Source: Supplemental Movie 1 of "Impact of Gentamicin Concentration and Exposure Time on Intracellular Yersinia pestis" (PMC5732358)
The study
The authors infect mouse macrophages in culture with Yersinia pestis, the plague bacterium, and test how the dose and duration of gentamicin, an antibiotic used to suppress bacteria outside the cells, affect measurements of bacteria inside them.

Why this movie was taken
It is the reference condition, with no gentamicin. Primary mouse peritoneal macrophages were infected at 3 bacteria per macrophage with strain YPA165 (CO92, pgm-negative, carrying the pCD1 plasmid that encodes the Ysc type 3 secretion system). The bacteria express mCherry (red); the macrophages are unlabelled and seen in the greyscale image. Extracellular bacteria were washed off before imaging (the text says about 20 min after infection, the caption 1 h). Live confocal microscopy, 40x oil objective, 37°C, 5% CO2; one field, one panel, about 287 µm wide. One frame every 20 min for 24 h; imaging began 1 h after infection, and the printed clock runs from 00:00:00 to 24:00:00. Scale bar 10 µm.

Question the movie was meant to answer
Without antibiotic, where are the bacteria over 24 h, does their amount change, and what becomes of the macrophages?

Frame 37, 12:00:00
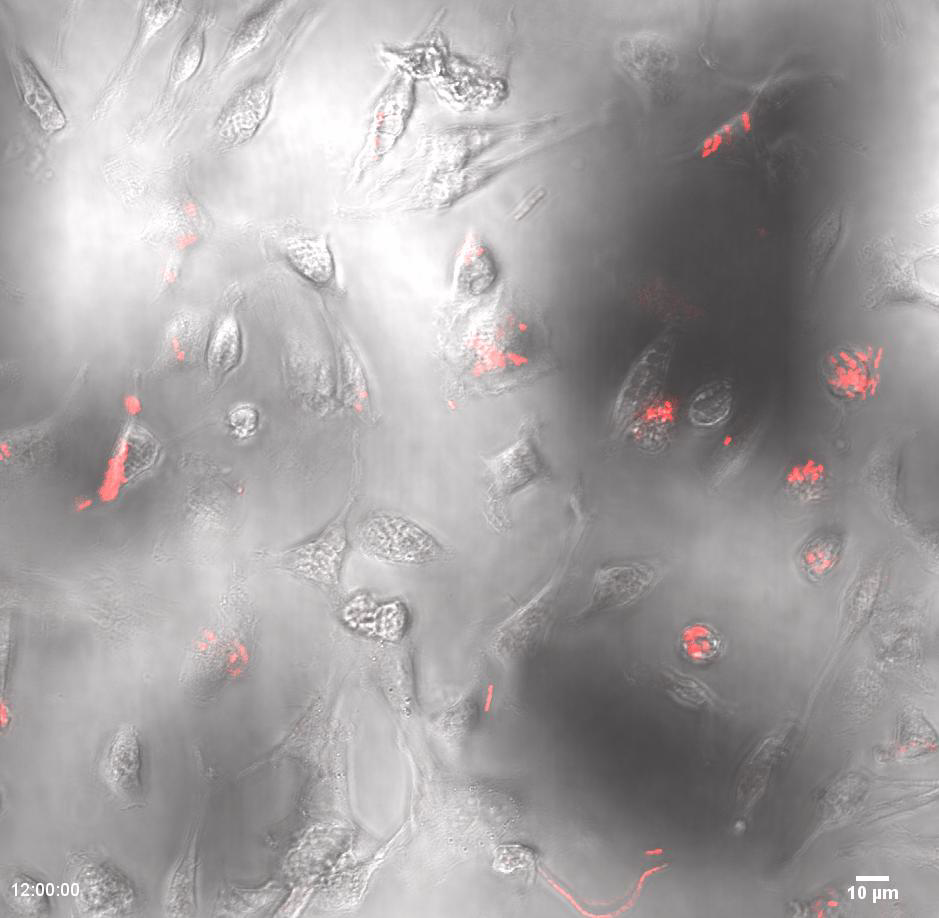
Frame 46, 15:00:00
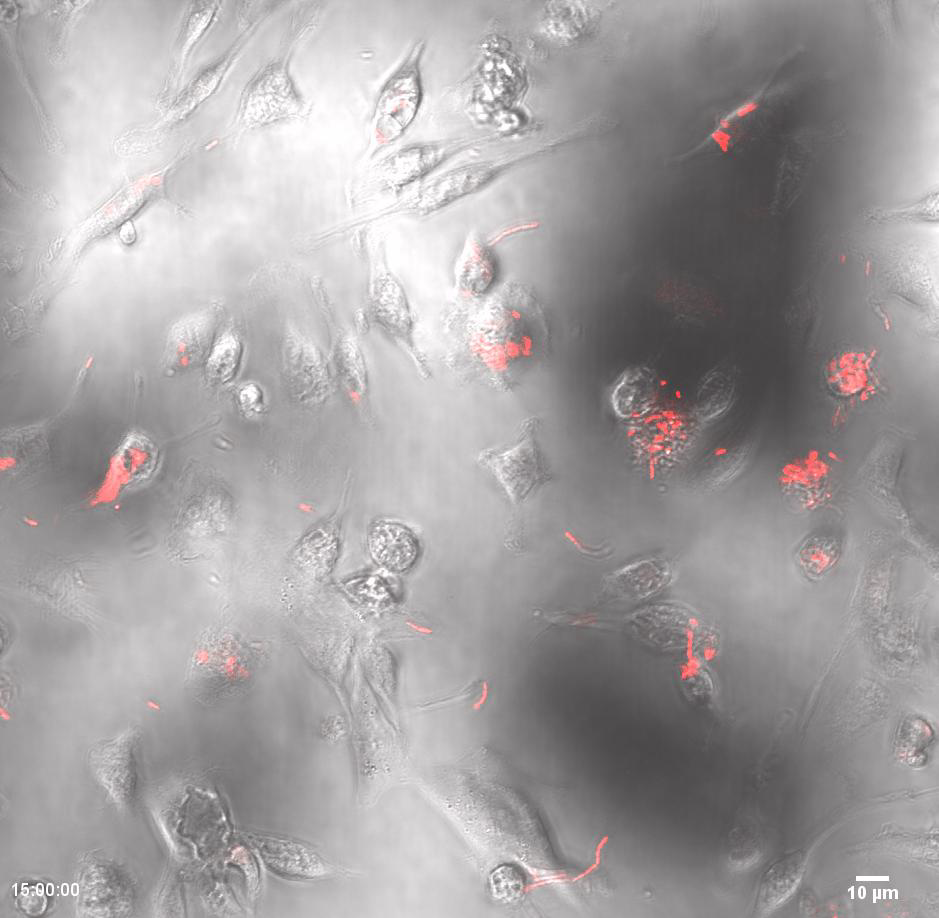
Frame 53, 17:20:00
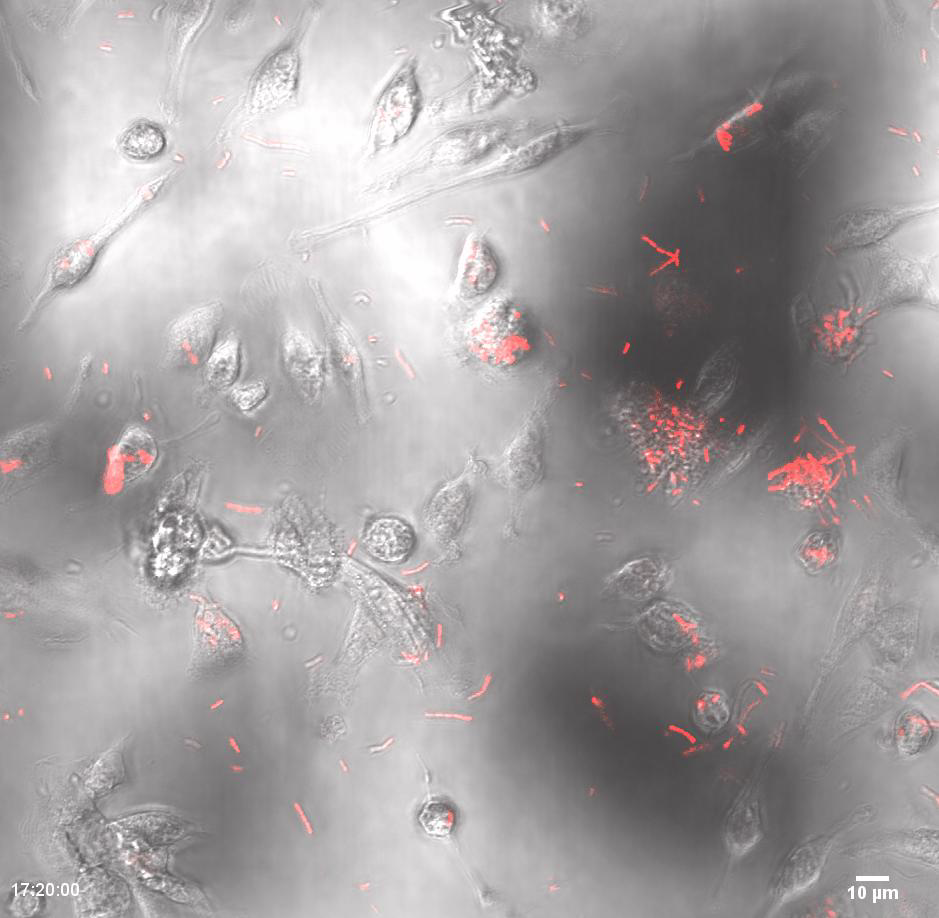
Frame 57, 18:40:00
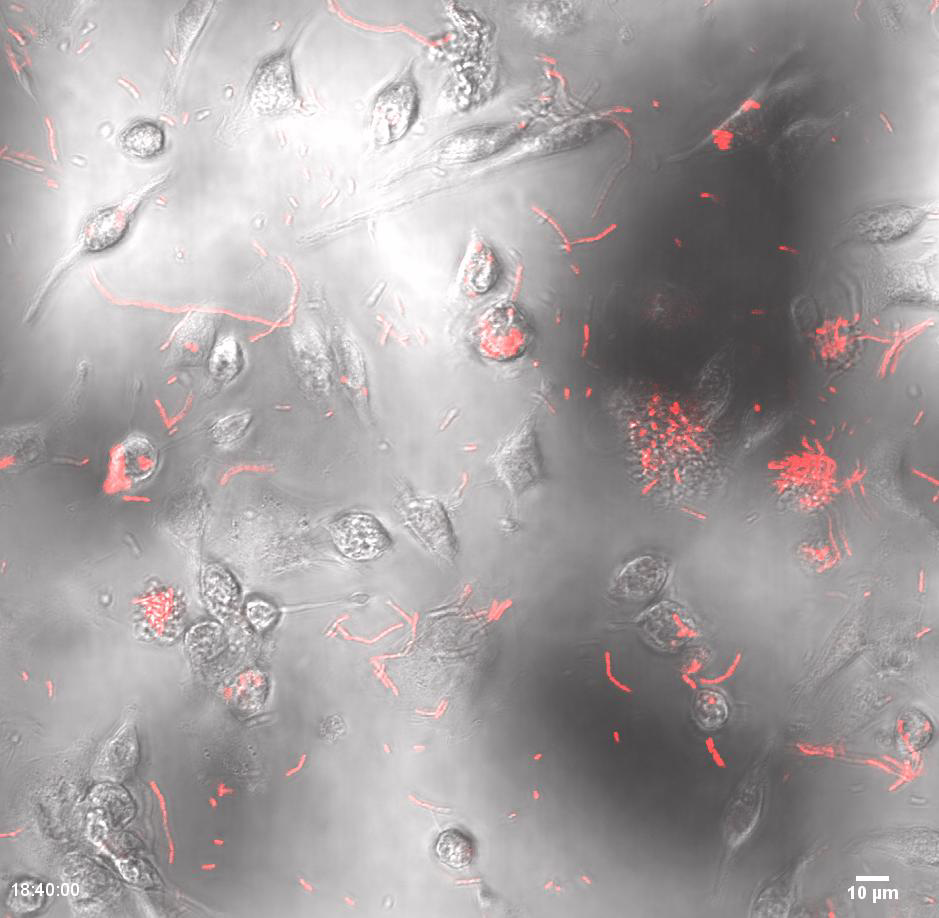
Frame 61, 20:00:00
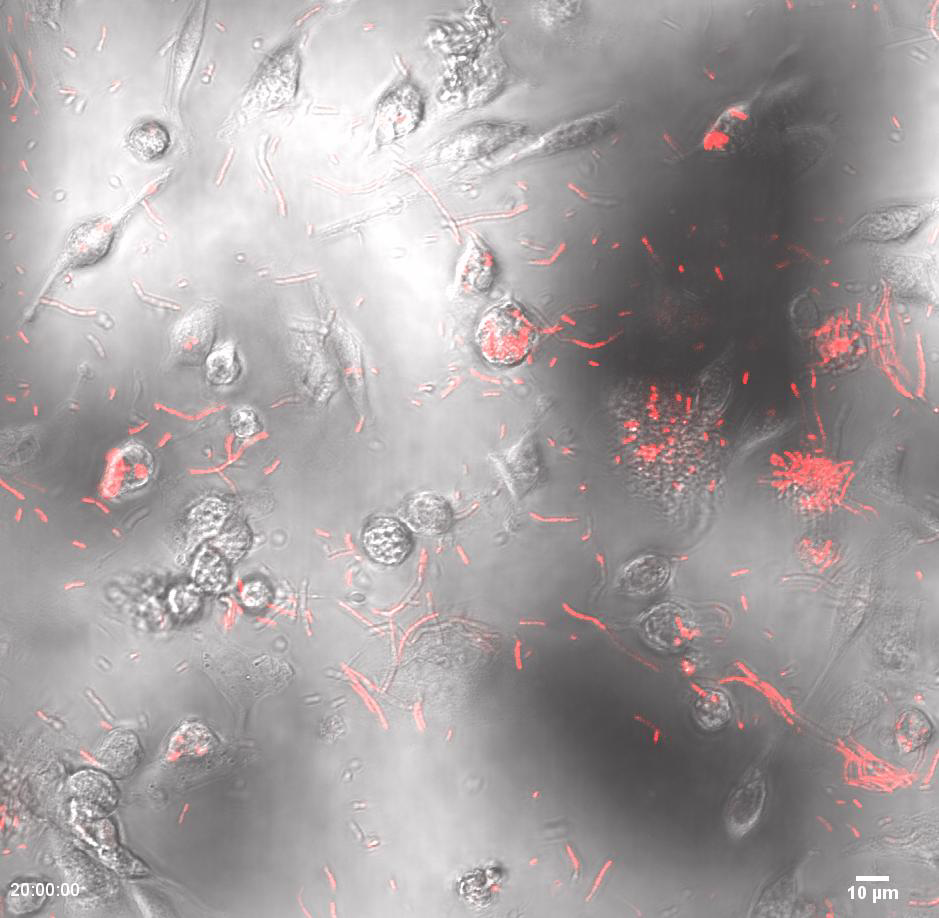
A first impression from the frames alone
A macrophage appears to engage a long extracellular chain, then rounds with an mCherry spot and dies hours later. Frames: the chain, roughly 40-50 µm long, stays in the same area for about six hours and becomes kinked and folded rather than drifting off like other chains. By 15:00-15:40 a small macrophage body sits at its end, and at 16:20 only a straighter, shorter piece lies beside that cell. At 17:00-17:20 the chain is gone and the now rounded cell shows an mCherry spot; it turns knobbly at 19:20 and is crumpled by 20:00. Inference: the cell may have captured and folded or broken up the chain, then died about three hours after taking up part of it. If so, this gives one contact-to-uptake-to-death interval for a single cell meeting free, Ysc-competent bacteria. It would also show that late uptake of a chain many times longer than a rod is still possible. The notes treat the chain and the dying cell as separate events. Drift of the chain and a coincidental mCherry spot remain possible.

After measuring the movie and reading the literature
Small macrophage touches plague chain, then collapses
One small macrophage with no visible bacteria for nearly 15 hours came up against a fragmenting chain of plague bacteria, carried a red spot the size of one to two bacteria from 16:00, and crumpled by 20:00; but the spot may be on its surface, and four other cells with small red spots did not crumple, so the movie does not show that the contact killed it.

What is missing comes first: no z-stack, no inside/outside stain, no death reporter, and no chains in the pCD1-negative movie. The one test of cause available inside the movie goes against it: of five cells with a small red spot or few rods, one collapsed by 24:00.

The sequence itself is seen in 1 of 1 cell. A free bacterial chain enters from the lower edge at 10:00, measures about 60 µm by 11:20, and is already in separate pieces while the nearest red is 11-16 µm from the small cell's centre. The cell therefore did not start its break-up. Later lengths rise and fall because pieces overlap and leave the window, so I draw nothing from them.

The small cell was present and rounded from the start, spread a little at 12:00-14:00 and rounded again by 14:20. It had no detectable red through 14:40; the chain reached its edge at about 15:00. A spot of 3-8 µm, about one to two rods, is clear at 16:00, while 27 µm of chain lies outside. Red stays in the cell in 12 of 12 frames; shifting the same path elsewhere gave at most 5 of 12. The spot thus moves with the cell, but its rim position and its fading at 18:20-18:40 leave surface attachment at least as likely as uptake. The cell turns knobbly at 19:20 and is crumpled at 20:00.

The first reader missed a large flat macrophage that spreads over the area and withdraws at 16:00, apparently with pieces of chain on it or on the strand joining it to the small cell. A large flat cell in that region later has chains along its margin until 24:00. That it is the same cell is inferred.

Eight comparison cells without red at 16:00 had not collapsed at 24:00, 8 of 8, which hints that this collapse was not routine. Against that, cell A gained a rim spot at about 20:00, lost it and did not collapse, and three cells bore small red loads for over 9 h uncollapsed.

The paper reports lysis, release and extracellular growth; Figure 1C shows free chains at 24 h, and Supplemental Figure 1 is a gentamicin test. Poor engulfment of long bacteria is known in E. coli, and Yersinia-induced macrophage death is known. What is left is one timed anecdote, cause and mechanism untested.

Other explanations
1. Uptake of one to two rods, then Ysc-dependent death (about 20%). For: no earlier red, spot in 12 of 12 frames, collapse; eight comparison cells A-H with no red in the centre disc at f49 were uncollapsed at 24:00, 8 of 8. Against: rim position, no growth of the spot, no z, and 4 of 5 spot-bearing cells did not collapse.
2. Surface attachment, on, over or under the cell (about 50%); injection from outside would then remain possible. For: rim position, fading at f56-57, cell A's spot in f61-66 then lost. Against: it follows the cell through its movement.
3. Earlier infection below detection or out of plane (about 10-15%). For: single plane, compressed colour, infection from time 0 elsewhere. Against: 45 frames without red.
4. Collapse unrelated to bacteria (about 40%, overlaps with 2). For: cell round for hours before contact, left on a strand when the large cell withdrew; crumpled material with little red at the top of the field from f29. Against: 8 of 8 comparison cells did not collapse.
5. Passing drift as the source of the spot: tested and unlikely. Swapping of free chain pieces between 20-min frames remains likely, so pieces after f48 cannot be matched one to one.
6. Splice or repeats: no sign; frame differences 5.3-8.4 grey levels, smooth.

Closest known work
Nearest opened: PMC11410268 (passages read): filaments of uropathogenic E. coli are engulfed 60- to 150-fold less than rods by THP-1 macrophages, with partial engulfment scored. Same: most of a long bacterial object stays outside. Differs: true filaments, E. coli, population counts, no single-cell fate. Left as new: one Y. pestis example with a time from spot to collapse, cause unproven.
PMC5732358 (source, opened): same movie; lysis and extracellular growth, not this encounter.
PMC5943596 (passages read): epithelial cells trap and wrap filamentous Legionella; cites filaments entering macrophages and fragmenting inside. Here separation began outside and before contact.
PMC3791455 (passages read): macrophages lift surface-bound E. coli with filopodia and lamellipodia.
PMC3338577 (passages read): YopJ-dependent macrophage death measured at 4-24 h; describes the CO92 YopJ as low activity. No single-cell contact-to-death time in the passages read.
PMC4633105 (passages read): filamentous Y. pestis in macrophages; suggests filaments may reduce re-phagocytosis.
PMC3871965 (search summary only): review of Yersinia entry and resistance to uptake.

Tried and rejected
Infection before contact: no in-plane red in f1-45. Small cell breaking the chain: pieces already separate at f34-35. Uptake of much of the chain: spot 3-8 µm, 27 µm of chain still outside. Drift past the cell: shifted-path test, at most 5 of 12 frames against 12 of 12; shifts overlap and are not independent. Spot predicts collapse: 1 of 5. My earlier claim that total red length rises after contact: withdrawn, windowed lengths fall as well as rise. Use of knobbly look alone as death: weak, since knobbly cells in the lower-left and left-centre groups persist or move for hours; the collapse is judged from the crumpled, static remains at f61-69. Comparison cells were chosen by eye, their discs were fixed while some moved, and they had some passing red (A, B, D, E, F). The large cell's red at f53 includes other bacteria and is not used; only 4.7 µm was measured on it at f49.

